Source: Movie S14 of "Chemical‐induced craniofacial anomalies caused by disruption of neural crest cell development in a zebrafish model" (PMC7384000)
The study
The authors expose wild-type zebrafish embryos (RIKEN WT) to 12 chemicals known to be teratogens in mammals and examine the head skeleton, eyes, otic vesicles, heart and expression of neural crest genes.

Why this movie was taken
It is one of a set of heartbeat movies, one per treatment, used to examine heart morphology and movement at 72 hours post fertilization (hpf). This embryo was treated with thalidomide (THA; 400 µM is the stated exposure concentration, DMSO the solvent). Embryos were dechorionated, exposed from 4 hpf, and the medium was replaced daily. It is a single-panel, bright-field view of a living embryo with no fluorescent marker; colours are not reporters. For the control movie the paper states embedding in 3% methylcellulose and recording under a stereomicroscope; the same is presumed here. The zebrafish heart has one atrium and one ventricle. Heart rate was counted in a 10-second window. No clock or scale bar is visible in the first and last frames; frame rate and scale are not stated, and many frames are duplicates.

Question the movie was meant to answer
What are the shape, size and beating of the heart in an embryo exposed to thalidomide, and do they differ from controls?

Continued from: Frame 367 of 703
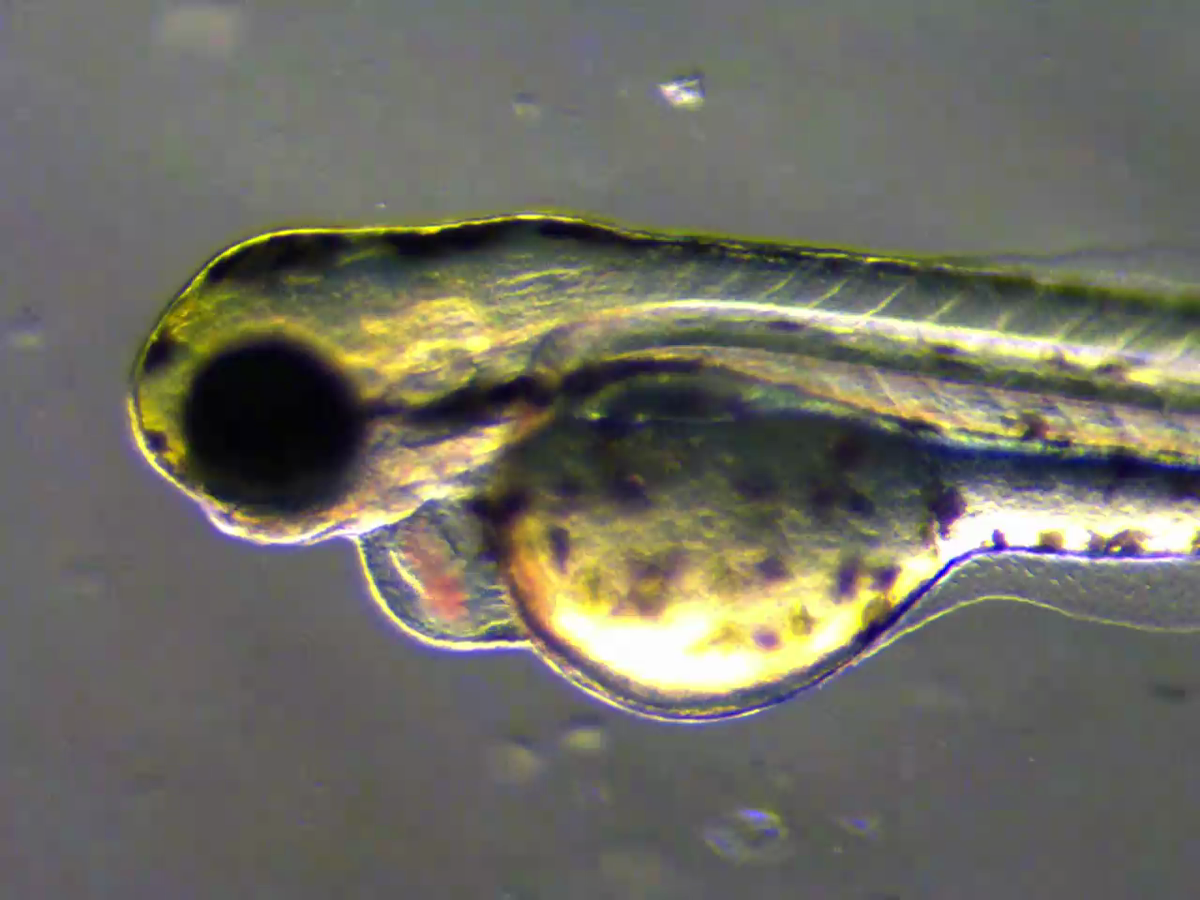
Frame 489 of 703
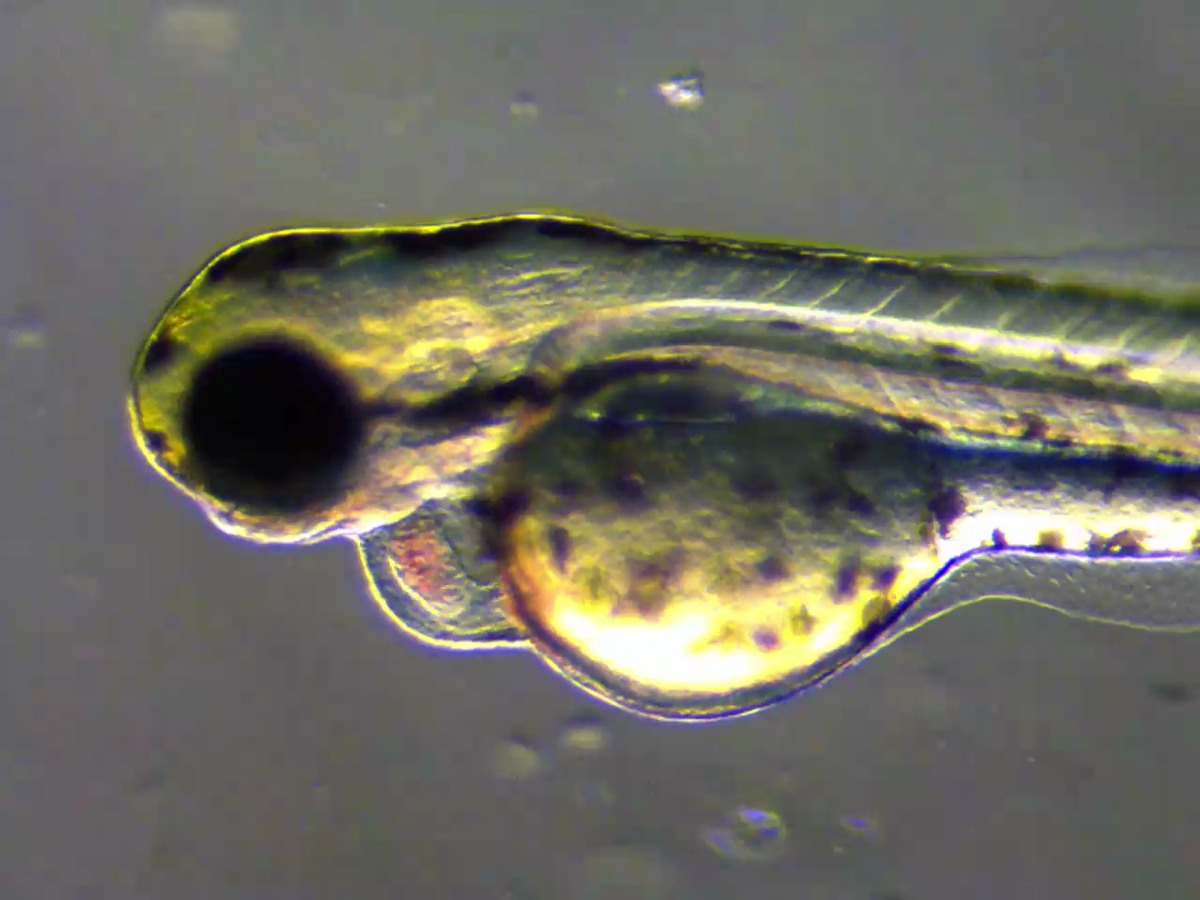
The heart repeats the same atrium-to-ventricle beat with no sign of fatigue or progressive blood pooling, so inflow and output probably stay balanced in this thalidomide-exposed embryo. In this cycle the full ventricle starts to empty while erythrocytes reappear beside the yolk, with a pale gap between the two pools. That gap favours fresh venous return over cells sloshing back through the atrioventricular canal, although a thin or fast backward jet could be missed. The atrium then loads, its cells gather at mid-heart, and they move abruptly into the ventricle, again as expected of active atrial contraction.

In this cycle a faint tint remains in the emptied ventricle toward the jaw; it is probably ordinary residual blood, since normal ventricles do not empty fully. The pericardial bulge and elongated blood path have not changed, so function remains coordinated despite a probably abnormal shape. Six fillings, each about 20 frames after the last, keep the rhythm even, but the rate is still undetermined.

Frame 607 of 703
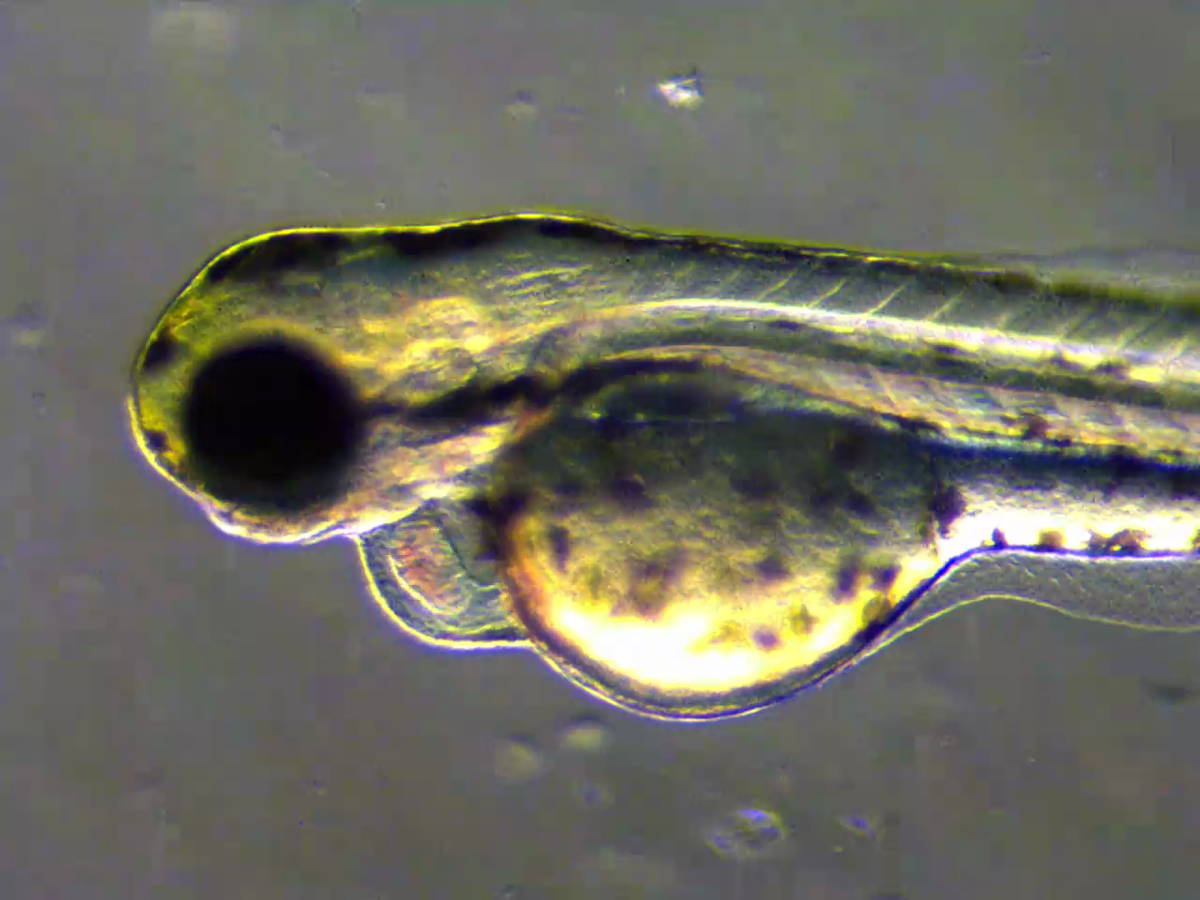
The thalidomide-exposed heart keeps its coordinated two-chamber beat, with no visible decline or progressive pooling. In the latest cycle erythrocytes leave mid-heart and fill the ventricle; the ventricle then pales gradually while the atrium takes up blood beside the yolk. The atrial blood gathers into a compact patch and moves quickly forward again. The fast transfer and slower reloading again fit active atrial contraction followed by venous return, and the steady resupply implies that blood is still circulating back to the heart.

The ventricle's tint is paler at this filling than at the previous one or at frame 489. It probably contains fewer erythrocytes in view or was caught at a slightly different phase, so this is not evidence of a weakening stroke. The pericardial bulge and elongated blood path persist unchanged. Six fillings arrive 18 to 22 frames apart without a gap. Any thalidomide effect is therefore more likely a lasting difference in heart shape than acute pump failure, although the absolute rate remains unknown without the frame interval.

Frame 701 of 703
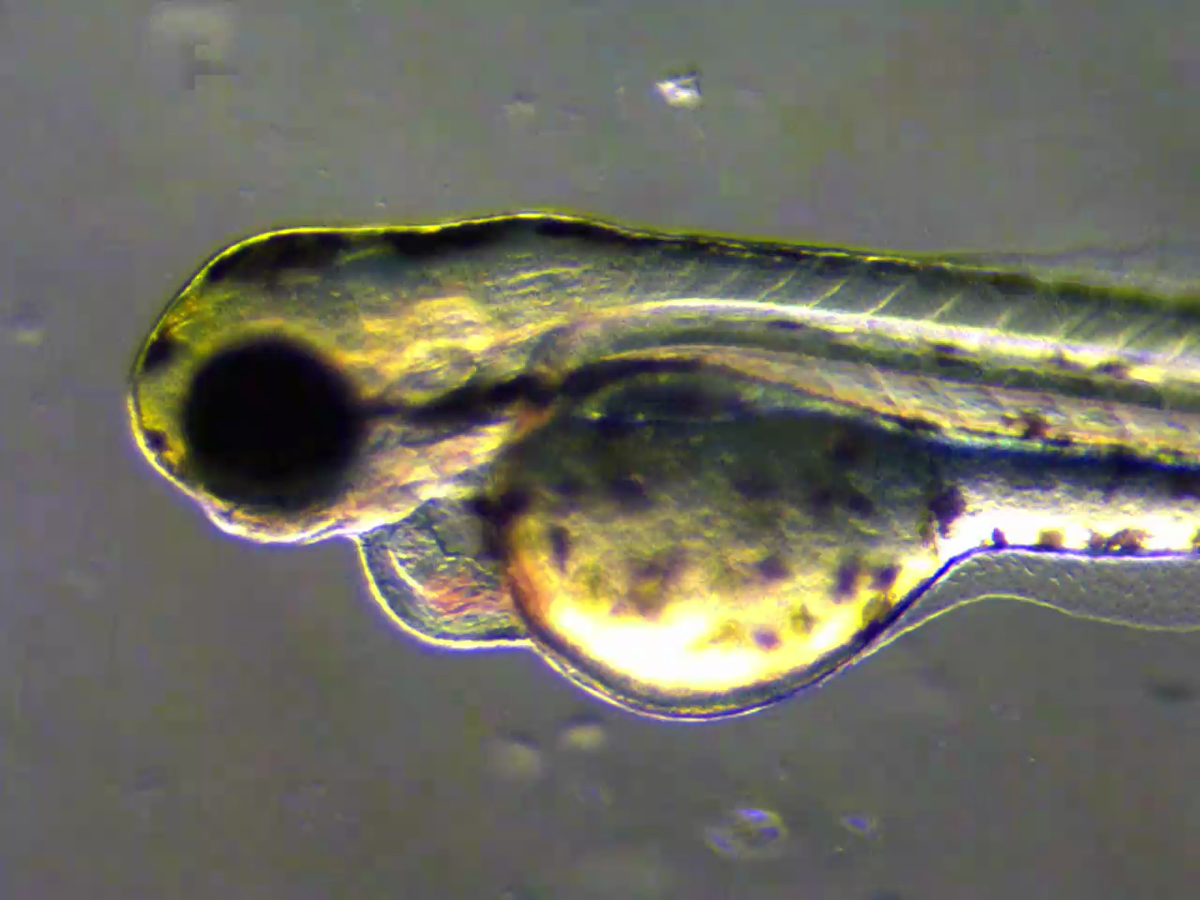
The heart ends the recording with the same coordinated beat, so this thalidomide-exposed embryo sustains atrial filling, atrioventricular transfer and ventricular emptying throughout. In the last cycle erythrocytes load the atrium beside the yolk, condense at mid-heart, then shift quickly into the ventricle. The ventricle stays well tinted briefly before paling as blood returns beside the yolk. Its stronger tint at the four fillings of this interval supports reading the paler one at frame 607 as a difference in phase or cell number, not a failing stroke.

The cycle returns to nearly the same phase after about 20 frames. The untreated control beats every 19 frames and the vehicle control every 21, so there is no sign of slowing if the movies play at the same speed, though this cannot be converted to a heart rate without the frame interval. The bulging pericardium and elongated blood path remain, consistent with oedema and probably incomplete looping. Thalidomide has therefore not prevented a working two-chambered heart here; its shape differs from these two controls, but whether output is weakened, and how general the difference is, needs more embryos.

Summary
The heart works as two chambers in series. The presumed atrium, beside the yolk, takes in venous blood and contracts it forward into the presumed ventricle below the jaw, which empties while the atrium refills. Haemoglobin in the erythrocytes reveals the order. Blood fills the ventricle at frame 1, leaves it by frame 5, and sits at mid-heart by frame 11. It then stays still until about frame 25. The trunk, which otherwise flickers probably with blood flow, freezes too, so the hold is most likely a repeated image. By frame 27 a complete atrium-to-ventricle transfer has been seen, and the same sequence recurs through frame 701.

The ventricle fills 34 times from frame 27 to frame 687, on average every 20 frames (range 18 to 22), with no dropped beat and no visible slowing. Its tint at filling and after emptying varies between beats but shows no build-up of residual blood, while the pericardial outline barely moves. Pacemaking, atrioventricular conduction and contraction therefore persist in this thalidomide-exposed embryo. The pericardial bulge and elongated blood path are already present at the start and do not visibly worsen.

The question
The movie answers much of it for this embryo. The heart has two working chambers that alternate regularly: frames 1, 149 and 489 show the ventricle filled, and frames 13 and 701 show blood loaded upstream. Its shape appears elongated, with the chambers nearly end to end along a path that runs forward and up toward the jaw.

Set beside the study's untreated and vehicle control movies, the sac bulges two to three times as far. In those embryos blood descends in front of the yolk into a compact chamber lying below the inflow. This supports pericardial oedema and probably incomplete looping, although pigment cells partly hide the control hearts and a side view can hide left-right looping. The beat takes 20 frames here, against 19 untreated and 21 in vehicle, so no slowing is evident if the movies share a playback speed. Absolute rate is unknown because the frame interval is not stated, and absolute chamber size because there is no scale. One embryo per group cannot show how general the differences are.

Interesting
1. The atrium refills while the ventricle empties, inside a sac of nearly constant outline. Ventricular shortening might help draw venous blood into the atrium. I am confident of the alternation, much less of suction. High-speed imaging of both chambers, before and after opening the pericardium, would test it.

2. The lower jaw is short, the eye is a fifth to a quarter narrower than in the two controls, the yolk is larger and the heart appears underlooped. The jaw and heart both draw on cells of the pharyngeal region, including neural crest and second heart field, so one early defect could affect both. A general delay is a strong alternative and would also explain the large yolk. Smaller eyes after 400 µM thalidomide are reported (PMC6501120), whereas exposure of wild-type embryos from 17 hpf caused no malformation or pericardial oedema (PMC10055635), so the early start here may matter. Confidence in the cause is low. Staging controls, lineage tracing and a thalidomide-resistant cereblon embryo could separate these.

3. Blood crosses to the ventricle quickly but reloads slowly, and a little tint sometimes remains after emptying. The asymmetry fits active atrial contraction; the residue could be normal or reflect mild backflow, which is pronounced at the canal in the second and third days before valves form (PMC2773122). The atrium refills from the yolk side, with a pale gap at first separating it from the ventricular blood, which favours venous return. I am fairly confident of the asymmetry, not of backflow. Labelled erythrocytes filmed at high speed, in treated and control embryos, would show flow direction and ejection fraction.

